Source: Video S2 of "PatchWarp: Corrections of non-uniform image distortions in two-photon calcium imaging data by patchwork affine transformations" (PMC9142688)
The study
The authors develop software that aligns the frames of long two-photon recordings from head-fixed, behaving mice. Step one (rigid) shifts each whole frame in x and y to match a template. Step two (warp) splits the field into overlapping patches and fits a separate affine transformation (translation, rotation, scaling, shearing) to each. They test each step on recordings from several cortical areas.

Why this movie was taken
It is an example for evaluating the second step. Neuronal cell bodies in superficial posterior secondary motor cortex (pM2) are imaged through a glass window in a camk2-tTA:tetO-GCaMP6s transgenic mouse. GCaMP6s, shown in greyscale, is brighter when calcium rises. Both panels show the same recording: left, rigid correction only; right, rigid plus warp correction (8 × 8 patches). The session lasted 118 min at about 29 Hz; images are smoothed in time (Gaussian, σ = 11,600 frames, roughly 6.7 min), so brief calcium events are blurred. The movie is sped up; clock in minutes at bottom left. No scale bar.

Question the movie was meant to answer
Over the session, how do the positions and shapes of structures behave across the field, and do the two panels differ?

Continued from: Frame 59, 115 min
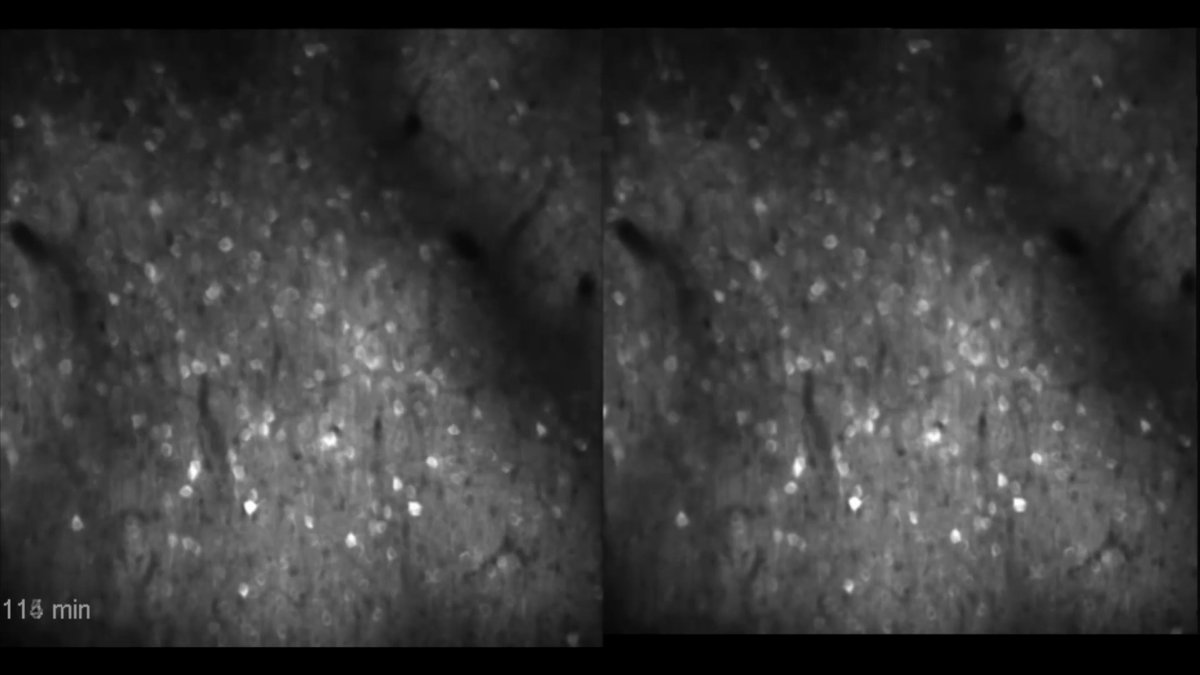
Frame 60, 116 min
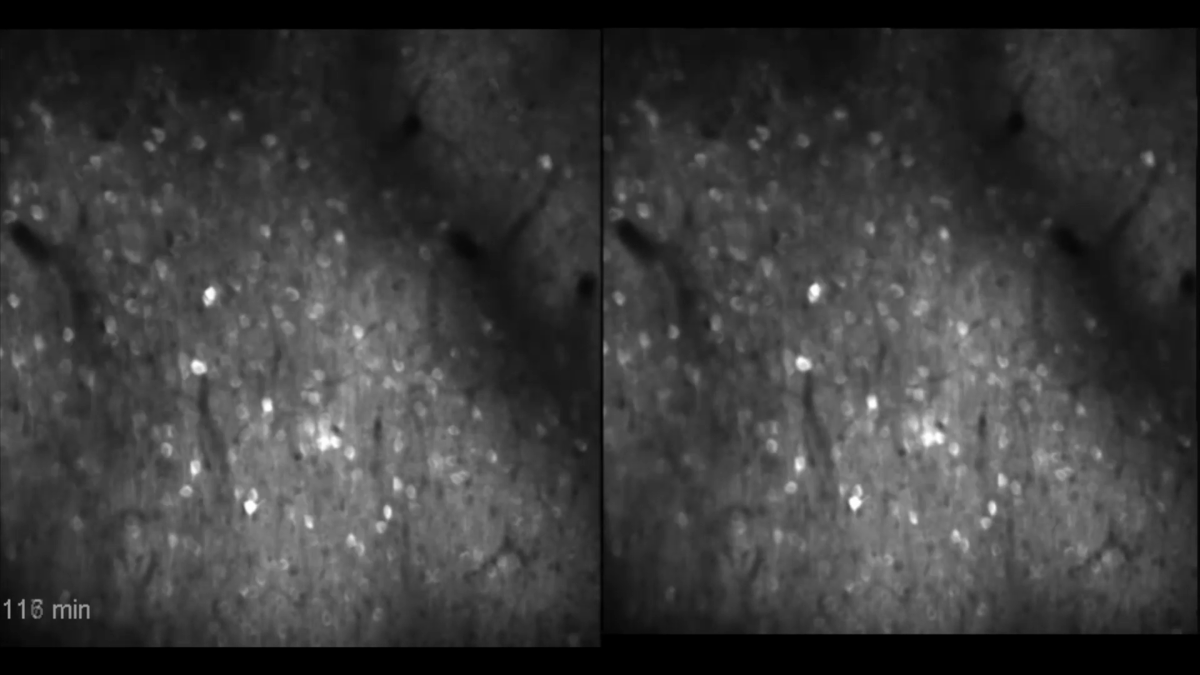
The excitatory neurons hand over high calcium once more within about two minutes. The soma at the upper end of the central vessel and another farther up flare together, while the one strong patch of the small-vessel cluster is joined by its neighbours. The cluster and the upper-end soma also rose together at 99 and 107 min, but over the session their brightness is only weakly related (correlation about 0.3), and each has often been bright alone. Loose joint recruitment is possible, perhaps with behaviour we cannot see.

Other neurons go the opposite way: somata along the central vessel's flanks dim, as does the group near the large vessel's shadow. Low in the field, one bright soma fades while its neighbour, a faint ring at 115, becomes strong. A similar switch between the central vessel and the touching pair lights a soma slightly off those seen at 115, probably a different cell rather than one that moved.

The soma below the central vessel stays bright. No jump in tissue position accompanies the handover, so it reflects activity. The slow stretch ends at about 1% in the rigid-only panel and 0.25% in the warped one. The rigid-only field is now about 0.35% larger than the warped one, the reverse of the start.

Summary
Excitatory neurons in superficial pM2 report their activity through GCaMP6s: spiking lets calcium in, and the sensor brightens. Throughout the session, changing subsets of neurons carried high calcium. The low pair that was bright at 0 min dimmed within minutes. At the upper end of the central vessel at least four somata, two round, one wedge-shaped and one elongated on the other flank, lit up in turn and sometimes together. The touching pair beside the small dark vessel switched leaders between 15 and 31 min. Neighbours often changed in opposite directions and then reversed, which fits separate firing histories better than bleaching or focal drift; the field as a whole grew about 20% brighter rather than bleaching. Behaviour probably drove some of this, but we cannot see it. The set of bright cells is almost unrelated from one frame to the next, about 2 min later, whereas the stated smoothing would keep them nearly identical. The effective averaging is therefore probably much shorter, and what cells did between frames is unknown.

Under this fast exchange, the tissue image slowly and smoothly stretched, unrelated to any single handover.

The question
Answered, by measurement rather than by eye. In the rigid-only panel, vessels and cells spread outward from the lower centre, nearly steadily: about 0.1% by 15 min, 0.26% by 31, 0.5% by 63, 0.74% by 95 and 1% by 116, with a rotation of roughly 0.2°. The tapering and branching vessels, on opposite sides of the field, end about 1.4% farther apart, over half a soma width. The centre hardly moves and the corners move most, so a whole-frame shift cannot correct it. In the warped panel the total stretch is about 0.25%, much of it in the first half hour, and typical local displacement falls to about a quarter. Within the same frames, warping enlarges the field by about 0.4% at the start, leaves it nearly unchanged around 65–80 min and shrinks it by about 0.35% at the end, as expected if its template resembles the middle of the session. Cells show no comparable change of shape: apparent reshaping mostly comes from neighbours lighting up, or from somata looking more ring-like or filled as they dim and brighten. Brief movements are not resolved.

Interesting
1. The slow stretch could be real tissue expansion, gradual movement toward a slightly different depth, or a change in optics or scanning. Fine detail, overall brightness and branching-vessel contrast also rise gradually, and the fixed structure slowly becomes less like its starting image, so some depth change is plausible. Elsewhere, a room-temperature immersion objective cooled the brain by 2–3 °C and lowered capillary flow (PMC6707784), though we do not know which objective was used here. Confidence is high in the stretch, low in its cause. Test with a fixed bead sample under the same scan, a z-stack at each end and brain temperature.

2. The small-vessel cluster and the upper-end soma were up together at about 99, 107 and 116 min. Over the session their correlation is only about 0.3, more than time-shifted controls, but they were picked after looking and each is often bright alone. They could share inputs or behavioural tuning. Low confidence. Test with neuropil-corrected, unsmoothed traces and simultaneous behavioural video.

3. The soma below the central vessel was bright at most times, with dips (clearest at 10 and 29 min), while its neighbours switched often. It may fire persistently, or express more sensor, perhaps also in the nucleus. The brightness is clear; the cause is uncertain. Test with transient kinetics, a calcium-independent marker and nuclear labelling.

